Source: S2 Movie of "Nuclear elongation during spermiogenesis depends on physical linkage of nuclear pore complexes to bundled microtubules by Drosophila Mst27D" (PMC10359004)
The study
The authors examine how the round nucleus of the early spermatid becomes a thin needle. They ask what nuclear pore complexes, the nuclear envelope, nearby microtubules and the spermatid protein Mst27D do in this process, using live imaging, mutants and binding assays.

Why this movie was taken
It is part of the basic description of nuclear pore behaviour in late spermatids, after nuclear elongation; no Mst27D mutation or drug is used. Cysts (groups of sister spermatids) were released from dissected testes and filmed live on a spinning disc confocal microscope at 25°C. Nup58-EGFP (white) is a nuclear pore protein and reports where pore complexes are. ProtB-DsRed (magenta) is Protamine B, a sperm chromatin protein, and marks the nuclei. Single panel showing a few elongated nuclei; each image is a maximum projection of seven planes 0.5 µm apart, drift-corrected. Stacks were taken every 5 min; the printed clock (h:min:sec) runs from 0:00:00 to 1:25:00. Scale bar 2 µm.

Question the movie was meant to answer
Where is the nuclear pore protein relative to the elongated nuclei, and does this change over time?

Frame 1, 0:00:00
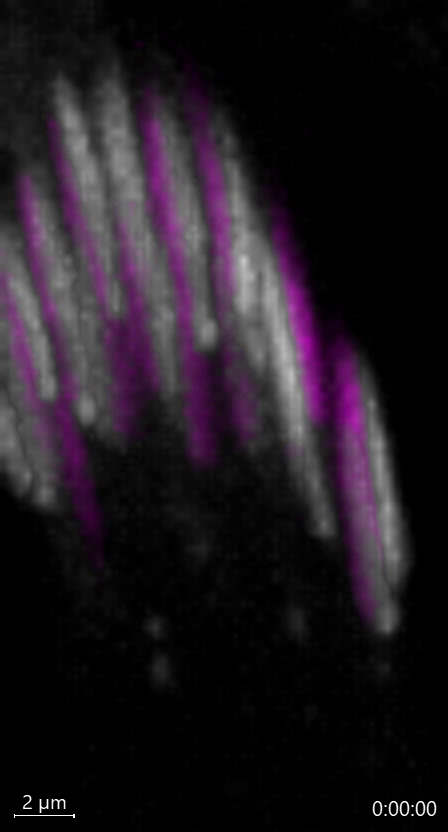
Sister spermatids in this cyst are reshaping and compacting their nuclei side by side. A *Drosophila* cyst normally holds 64 spermatids, joined by cytoplasmic bridges, whose round nuclei become thin needles as protamines largely replace histones. From other work, a microtubule-rich "dense complex" assembles along one face of each elongating nucleus, and pore complexes gather in the envelope on that face. Mst27D is a candidate link between pores and microtubules; neither is labelled here. The movie asks whether pore complexes keep their place along the nucleus once it has elongated.

These nuclei are already late: ProtB-DsRed fills slender, parallel rods, roughly 10 µm long where one can be followed fully, so protamine loading is well under way. Nup58 is strongly polarised. Instead of ringing each nucleus, it forms a long band along one flank, clearest in the outermost, best-isolated nucleus. The bands look partly separate from the chromatin, and several nuclei extend beyond their neighbouring band at one end. That could mean pores occupy only part of the envelope's length, or have already begun to shift, but crowding and the projection make pairing and true contact uncertain. A few faint Nup58 spots lie beyond the bundle, perhaps pore proteins already in the cytoplasm; one frame cannot show their origin.

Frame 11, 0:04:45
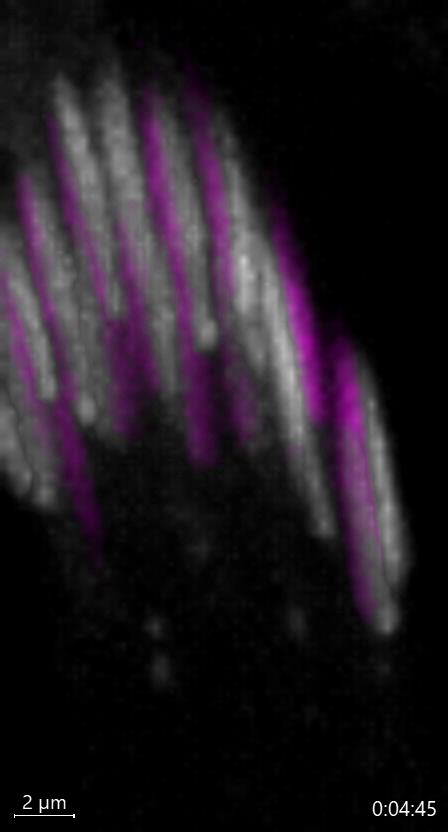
The spermatids show no measurable change here, but this says little about their stability. Stacks were taken only every 5 min, so the view at 4:45 is probably still the first stack held on screen: every Nup58 band, ProtB-DsRed rod and faint distal spot matches down to its fine texture. Living cytoplasm would normally show at least slight changes in position or intensity.

The match therefore cannot show whether pore complexes are anchored, drifting slowly along the envelope or exchanging subunits. The starting arrangement stands: Nup58 lies along one flank of each compacting nucleus, and several nuclei reach past the neighbouring band at one end. The useful test will be whether the ends of the bands move relative to the ends of their nuclei in later stacks. If both move together, the whole spermatid has shifted; if only Nup58 moves, the pores are being redistributed.

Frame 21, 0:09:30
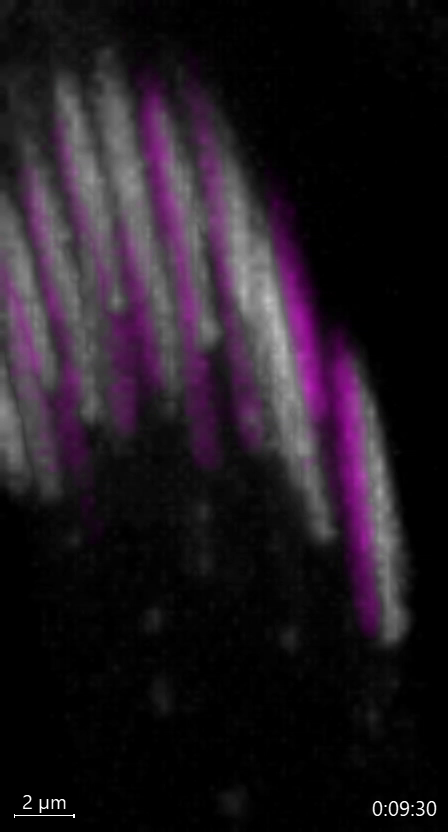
The pore-rich side of each nuclear envelope largely keeps its position along the compacting nucleus over this one new 5-min stack. In the outermost spermatid, the distal ends of the Nup58 band and the ProtB-DsRed rod shift together by only a few tenths of a micrometre. Among its inner sisters, nuclei still reach past neighbouring bands by similar amounts. This argues against rapid sliding of pores along the envelope, but not against slow redistribution or subunit exchange.

Nup58 now overlaps less with chromatin in the outermost spermatid, leaving two cleaner parallel tracks. Pores may be separating sideways from the condensed chromatin, but a slight roll of the nucleus would look the same in projection, and rolling or tilting probably also explains the dimmer tip of one inner nucleus. The faint Nup58 spots beyond the bundle have changed arrangement, consistent with mobile cytoplasmic material; 5-min sampling cannot show whether any came from the bands.

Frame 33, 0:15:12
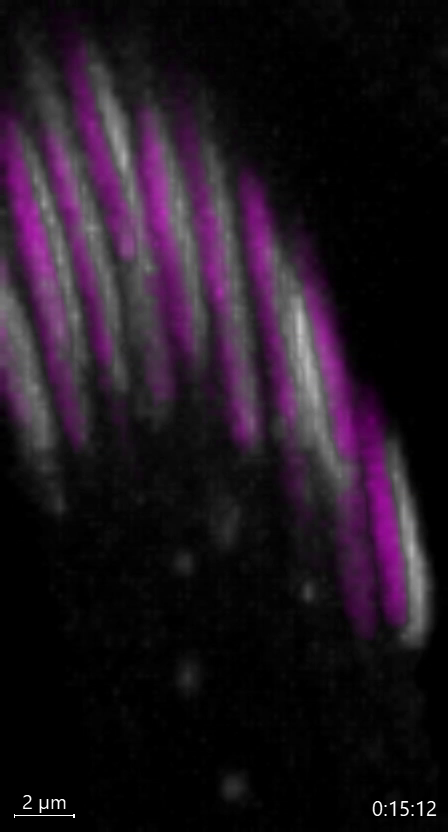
The cyst probably rolls or tilts as a unit between the two new stacks, bringing a different set of sister spermatids into the imaged volume, while each nuclear envelope keeps its pore-rich flank. A dim ProtB-DsRed rod appears just inside the outermost nucleus, other rods change brightness, and the faint Nup58 spots beyond the bundle shift roughly together. Those spots seem to travel with the cyst's cytoplasm rather than stream out of the bands.

Nup58 now alternates with chromatin in narrower, cleaner tracks, so pore-rich envelope and compacted chromatin stay side by side. In the outermost spermatid, the upper part of the band fades by about 10 min, then a shorter, brighter band is seen by 15 min. Its nucleus also looks shorter than at 9:30, and the distal ends of both stay nearly level. Tilt explains this better than pores withdrawing, although slight retreat from the opposite end remains possible. Sustained redistribution along the nucleus is not yet evident.

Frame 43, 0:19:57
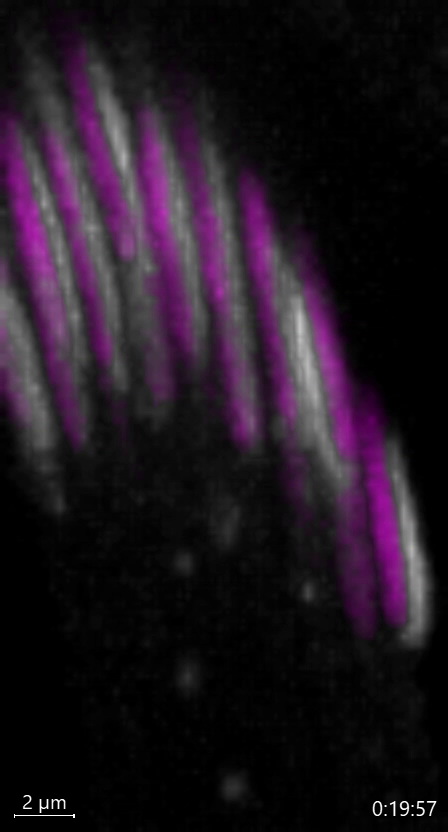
The spermatids show no visible change, and this again says nothing about pore mobility: every Nup58 band, ProtB-DsRed rod and cytoplasmic spot stays identical, so the view is almost certainly still the 15-min stack held until the next one at 20 min.

The held stack does give a baseline for the two outermost, best-resolved spermatids. In each, the pore-rich envelope sits off-centre along the nucleus: chromatin extends roughly 1.5–2 µm past the band at the end away from the spotted cytoplasm, while Nup58 reaches slightly beyond the chromatin at the other end. If real, this offset would mean that pores are being concentrated toward one end of the nucleus, or that their envelope is starting to extend past the condensed chromatin. Tilt could exaggerate it, and some inner sisters do not clearly share it. Growth of the offset in later stacks would support directed redistribution.

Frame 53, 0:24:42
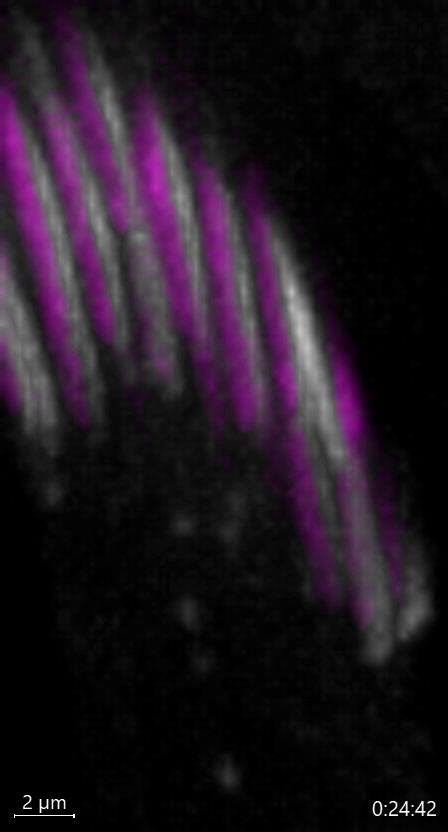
The cyst's edge has rolled or tilted again, while the pore-rich envelope keeps to one flank of each compacting nucleus. One new stack arrives near 20 min and is then held. The formerly outermost spermatid loses most of its ProtB-DsRed and Nup58 signal, leaving a Nup58 patch near the distal end. Just inside it, fainter nuclei and a longer Nup58 track come into view. Both markers dimming together fits a nucleus leaving the imaged volume better than pores dispersing.

Among the inner sisters, nuclei and bands shift together by roughly 0.5 µm, away from the spotted cytoplasm, so pores show no clear sliding of their own. Nup58 still reaches slightly past chromatin at some outer distal ends, but the offset has not clearly grown. The 1.5–2 µm baseline I set at 19:57 was too dependent on tilt, and those outer spermatids can no longer be matched reliably. The cytoplasmic Nup58 spots move unequally, probably independently of one another or at different depths.

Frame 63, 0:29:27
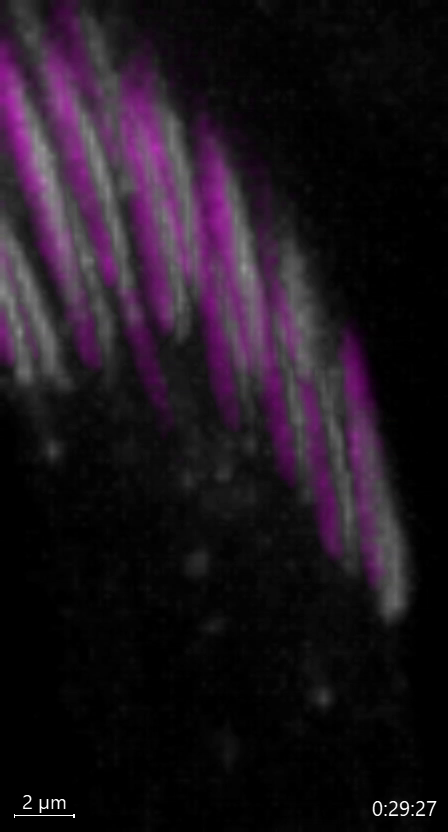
The cyst has moved as a unit and probably rolled again, while each nuclear envelope keeps its pores on one flank. A single new stack at about 25 min shows the change, and it is held through 29:27. Nuclei, Nup58 bands and several of the cytoplasmic Nup58 spots all shift by roughly 1–1.5 µm toward the end away from the spotted cytoplasm. That shared motion means those spots were carried with the cyst rather than shed from the bands.

Rolling probably explains the rest. Inner nuclei now overlap, one slim nucleus appears where only diffuse Nup58 lay, and the brightest outer band becomes dimmer and patchier. Pore loss cannot be excluded, but new ProtB-DsRed profiles appear beside it at the same time. Most resolvable nuclei carry Nup58 on the side facing the cyst's outer edge, suggesting that sisters share an orientation. At the outermost distal end, Nup58 still reaches about 1 µm past chromatin, much as before, so directed redistribution remains unproven.

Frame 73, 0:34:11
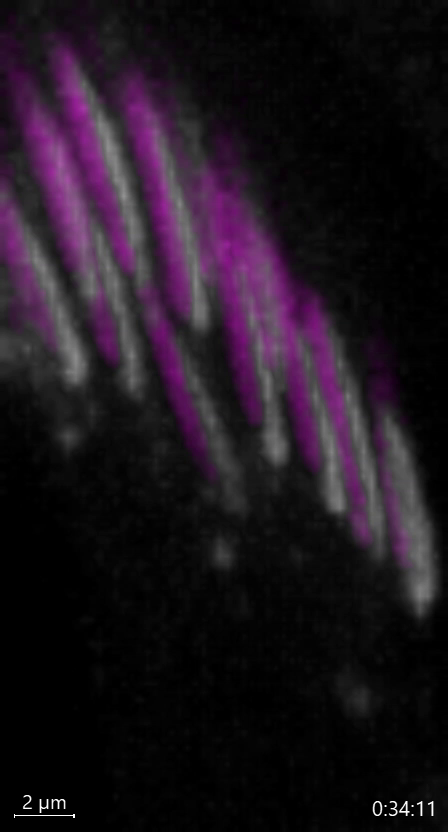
Pore-rich envelope now reaches past the compacted chromatin in most resolvable sisters, the first hint of pores being redistributed along the nucleus. One new stack arrives near 30 min and is then held. At the end facing the spotted cytoplasm, Nup58 extends roughly 0.5–1.5 µm beyond ProtB-DsRed in several spermatids, often with a brighter tip. At 29:27 this overhang was mainly evident at the outermost nucleus, and some inner nuclei reached past neighbouring bands instead. At the opposite end, some chromatin tips lack strong Nup58.

Pores may be moving toward what is probably the tail end, or their envelope may be extending there while the chromatin retracts. The shared direction favours a common polarity, but the cyst has shifted by up to 1 µm and rolled again, so tilt or altered nucleus–band pairing could contribute. Three cytoplasmic Nup58 spots seem to move with the cyst; the fainter ones are no longer visible, probably out of the volume. The overhang must persist or grow to count as redistribution.

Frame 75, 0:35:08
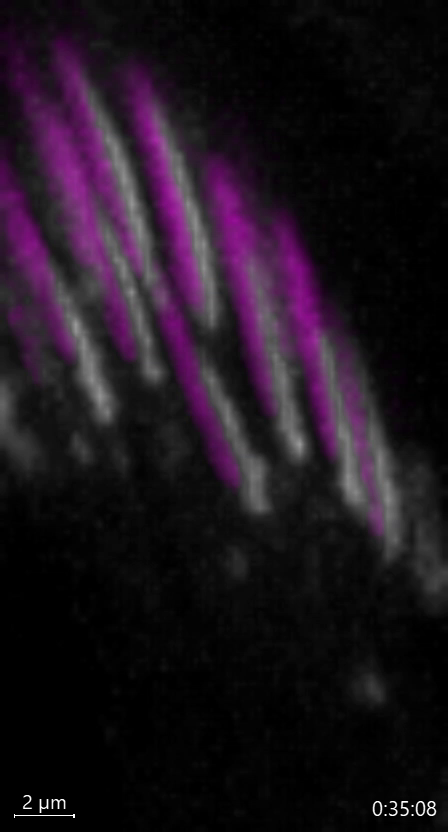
The polarised offset between pores and chromatin persists into an independent stack at 35 min, so last note's overhang was not a one-stack accident of tilt. In most resolvable sisters, Nup58 still extends about 0.5–1.5 µm past ProtB-DsRed toward the spotted cytoplasm. It has not clearly grown; only the innermost spermatid seems to show more, about 2 µm, and its nucleus is crowded.

The opposite end is now more informative: three outer nuclei have roughly 3–4 µm of chromatin with little adjacent Nup58, whereas two inner sisters carry it along most of their length. Pores may therefore be concentrating toward the probable tail end at different rates, although unequal tilt could hide part of a band.

The cyst shifts about 0.5–0.8 µm sideways, carrying the three Nup58 spots along. The outermost spermatid loses its ProtB-DsRed while its Nup58 blurs, more likely leaving the volume than dispersing its pores.

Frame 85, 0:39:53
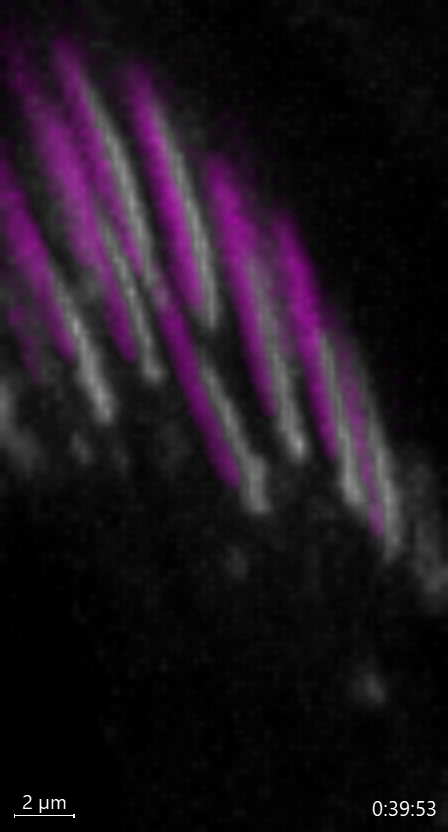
The spermatids show no visible change from 35:08 to 39:53. Every Nup58 band, ProtB-DsRed rod and cytoplasmic spot stays identical, so this is the 35-min stack held on screen and adds no evidence about whether pores are still moving.

The held view does sharpen how to read the offset. Pore-rich envelope and chromatin lie only about 0.5–0.7 µm apart side by side, so tilting a rigid nucleus with its band should slide one past the other by roughly that much at most. Several sisters exceed this, with Nup58 reaching more than 1 µm past chromatin toward the probable tail end and, in two outer nuclei, about 3–4 µm of chromatin at the other end with little Nup58 beside it. Tilt alone is therefore a weaker explanation than I allowed earlier. Mispairing of neighbours, or part of a band lying outside the volume, remains possible. The next new stack must show whether the offset grows.

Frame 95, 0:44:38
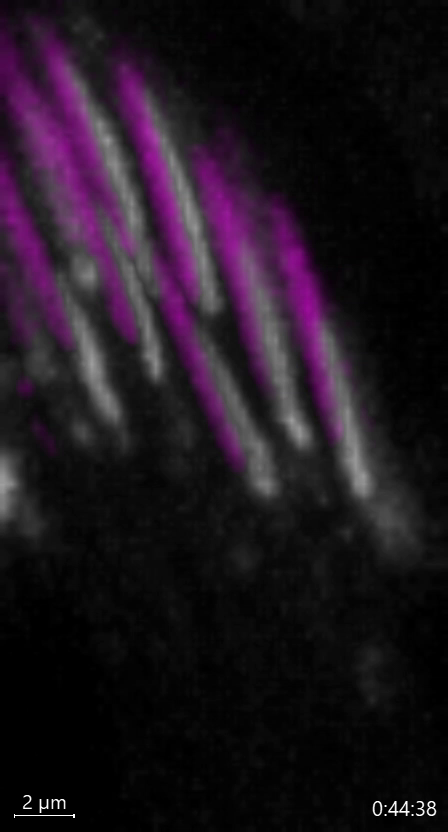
The pores and chromatin of some spermatids are moving apart lengthwise: the offset has now grown, as redistribution predicts. In the one new stack, near 40 min and then held, Nup58 overhangs ProtB-DsRed toward the probable tail end by roughly 3 µm in the innermost clear sister (about 2.3 before). It grows by about 0.5 µm in two others, stays level in two, and does not grow in one whose band still flanks its nucleus.

Chromatin ends draw back by about 0.2–0.8 µm throughout the bundle. Where the overhang grows most, the band's distal end stays nearly in place; in most other sisters it draws back too, by 0.3–0.5 µm. The whole bundle therefore shifts headward while pore-rich envelope in some spermatids resists that shift, perhaps held by microtubules. These frames cannot tell which partner moves. The opposite nuclear tips also advance slightly, so nuclear shortening is a weaker explanation. Uneven growth fits sisters progressing at different rates, but unequal tilt may contribute.

The outermost slim nucleus disappears beside a blurred Nup58 remnant, probably leaving the volume. A round Nup58 spot and two small ProtB-DsRed spots appear among the innermost spermatids; their origin is unclear.

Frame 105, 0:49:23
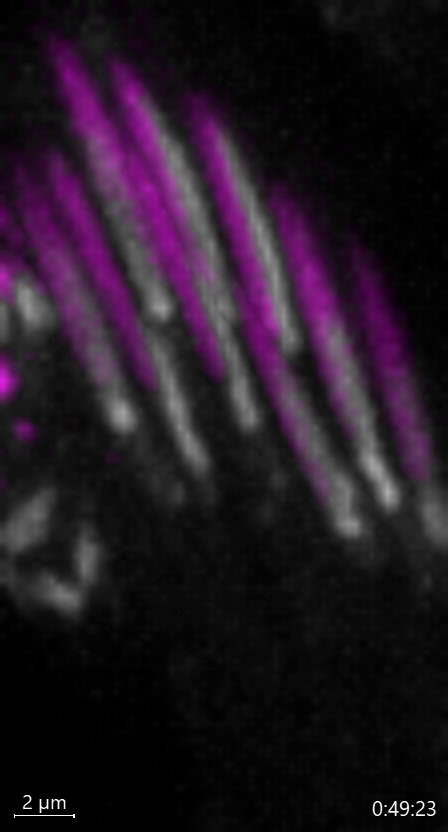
The cyst is carried bodily by about 3 µm toward its outer side, yet the pore-rich bands keep their lead over the chromatin. In the single new stack, near 45 min and then held, the distal tips of most Nup58 bands move nearly in parallel, so sisters can be matched. The band still overhangs ProtB-DsRed by about 3 µm in the spermatid that led before, and the overhang grows by perhaps 0.2–0.5 µm in three others. That supports continuing, uneven redistribution toward the probable tail end, although these gains are near the measurement limit and staggered neighbours still make some pairings uncertain.

The same shift would place the round Nup58 spot noted at 44:38 on the tip of an inner band now visible, so it was probably part of that band rather than separate material.

Bright Nup58 patches and compact ProtB-DsRed spots also enter beside the innermost sisters. They may be pore clusters and nuclei in other orientations; their appearance coincides with the shift, so it does not show shedding.

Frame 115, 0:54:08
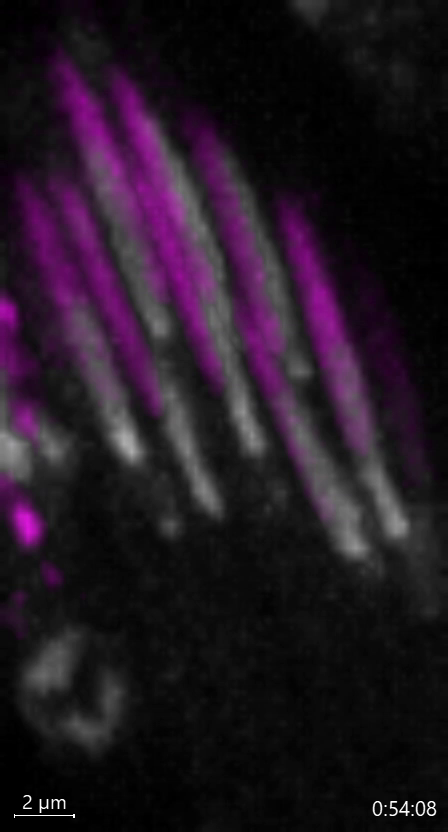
Pore-rich envelope keeps moving toward the probable tail end relative to the chromatin. In the one new stack, near 50 min and then held, the overhang reaches roughly 3.9 µm in the leading spermatid (about 3.3 at 49:23) and 2.4 µm in a neighbour (about 1.9); others gain less. In that neighbour both chromatin ends shift tailward by only about 0.3–0.4 µm while the Nup58 tip advances about 0.9 µm, so its nucleus is not simply shortening. Microtubule-linked transport of pores, or of the envelope carrying them, is possible but untested here.

The outermost spermatid dims in both markers, probably leaving the volume.

Beside the innermost sisters, the Nup58 patches and compact ProtB-DsRed spots move together by 4–5 µm, far more than the cyst does. They therefore probably belong to a neighbouring cell or cyst. Among them, Nup58 outlines a patchy ring about 3 µm across without ProtB-DsRed inside, perhaps a nucleus lacking protamine.

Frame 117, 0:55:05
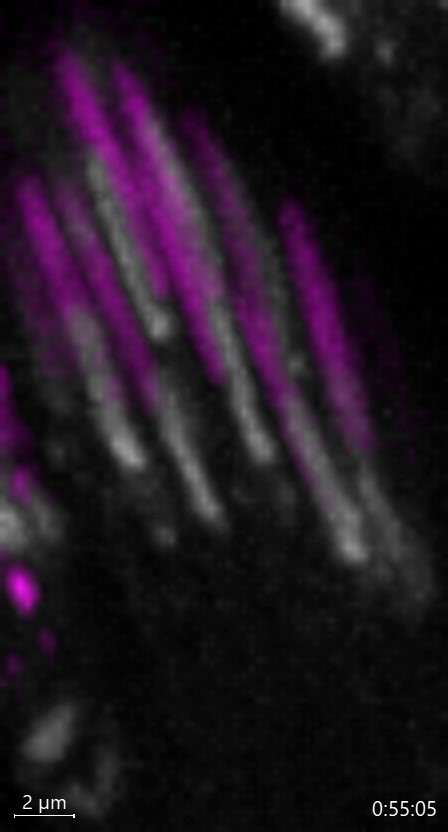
The pore-rich envelope keeps gaining on the chromatin toward the probable tail end in the new stack, which arrives near 55 min. The overhang of Nup58 past ProtB-DsRed reaches roughly 4.4 µm in the leading spermatid (about 3.9 before) and 3.0 µm in the neighbour followed at 54:08 (about 2.4). In both, the Nup58 tip advances about 0.3–0.4 µm while the chromatin end stays or draws back slightly, so common drift cannot explain the gain. The leader's nucleus also dims, which may exaggerate its retreat, but its band stays about 5 µm long, so the pores are advancing without spreading. The long Nup58 track reaching far up the neighbour's nucleus is probably two sisters' bands end to end: two separate lines were visible there at 35–40 min, and the brighter lower part is only about 6 µm long.

On the outer side, one band and its nucleus dim together and another band blurs, more consistent with rolling out of the volume than with pore loss. The patchy Nup58 ring and compact ProtB-DsRed spots travel another 2–2.5 µm together, supporting their assignment to a neighbouring cell or cyst. A bright Nup58 patch without ProtB-DsRed also appears well outside the bundle's outer edge, probably in another cell.

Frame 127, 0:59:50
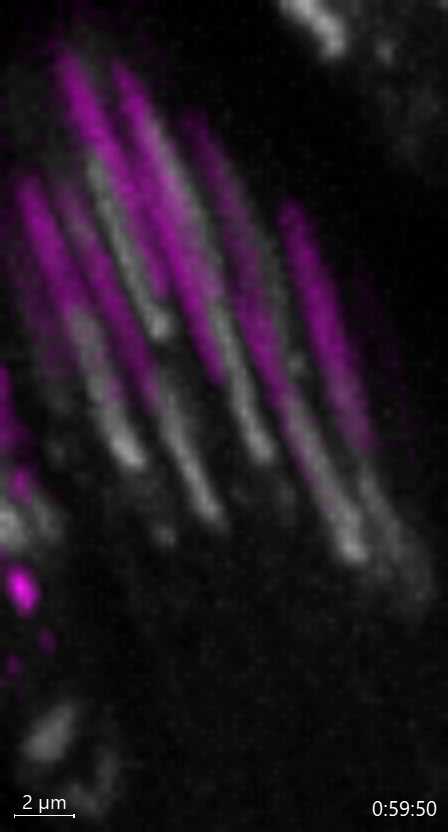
The spermatids show no visible change: every Nup58 band, ProtB-DsRed rod and neighbouring-cell patch stays identical, so this is the 55-min stack held on screen. It cannot show whether pores have kept moving.

The measurements so far do give an average pace. The leading spermatid's overhang grew from about 2.3 µm at 35 min to 4.4 µm at 55 min, and its neighbour's from about 1.9 to 3.0 µm between 45 and 55 min, or roughly 0.1 µm per minute in each. In reconstituted transport, dynein and kinesin-3 move at about 0.4–1.5 µm per second (PMC10662051), hundreds of times faster. The pores are therefore probably not running freely on motors; remodelling of the envelope, chromatin or microtubules may limit them.

In the leader, the distal band begins about where chromatin ends. The neighbour's sharp band still overlaps the last few micrometres of its chromatin, which fits unequal progress. Another Nup58 band flanks the leader's chromatin and could also belong to it.

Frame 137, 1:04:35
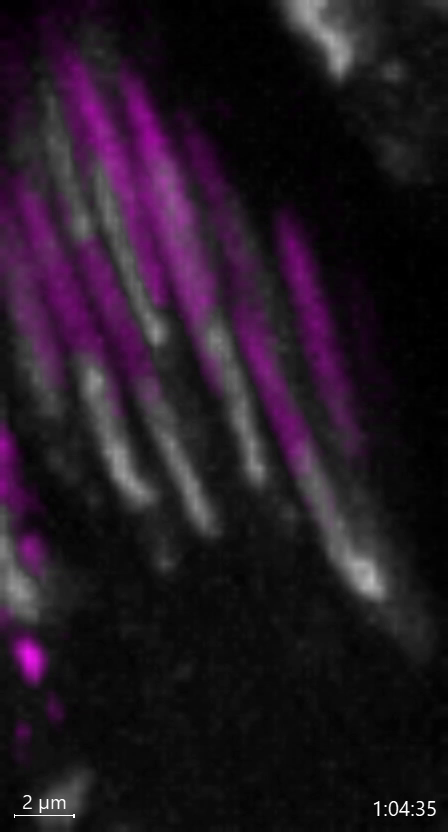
Pore-rich envelope keeps advancing past the chromatin in the single new stack, first seen at 1:00:19 and then held. The overhang is now about 4.9 µm in the leading spermatid (4.4 before) and 3.4 µm in the neighbour (3.0), so the pace of about 0.1 µm per minute continues. The outer nuclei shift only about 0.3 µm, while the neighbour's Nup58 tip gains roughly 0.6 µm, which suggests that the pores are moving more than the chromatin.

The neighbour's sharply resolved Nup58 now starts lower, with a gap between it and the diffuse signal over its chromatin. That fits two sisters' bands coming apart in the projection better than pores clearing from one nucleus, because the sharp band stays close to 6 µm long. A brighter Nup58 tip in an outer spermatid, well past the end of its chromatin, suggests pores displaced tailward there too, though the adjacent blurred band may overlap it.

On the inner side, another band with a bright tip and fainter nuclei come into view, so some rolling is certain. One inner band's two ends both advance by more than 1 µm, but its nucleus seems to move too, making this weak evidence for transport as a block.

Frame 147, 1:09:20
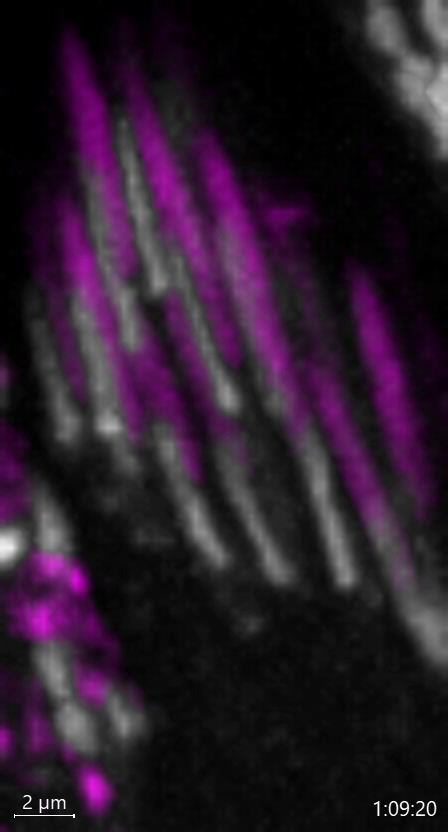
The cyst is carried about 3 µm toward its outer side and the probable tail end in one new stack, first seen at 1:05:03 and then held. Against that shared drift, the neighbour's Nup58 band advances further: its sharp segment gains more than 1 µm on the chromatin, and the overhang rises from 3.4 to about 5 µm. Its length falls only slightly, to about 5.3 µm, as if pore-rich envelope were moving as a block, and it now begins close to where chromatin ends. Diffuse Nup58 still overlies that chromatin, more likely another sister's band than pores left behind.

The leader's overhang does not grow; it reads about 4 µm, which more likely reflects tilt or altered pairing than pores retreating. Nor does that of the next sister inward grow. Progress is therefore uneven rather than a steady 0.1 µm per minute. Innermost spermatids now in view show bands mostly beside chromatin, with little overhang, fitting asynchronous sisters.

The neighbouring cell's ProtB-DsRed and Nup58 move about 5 µm, independently of this cyst.

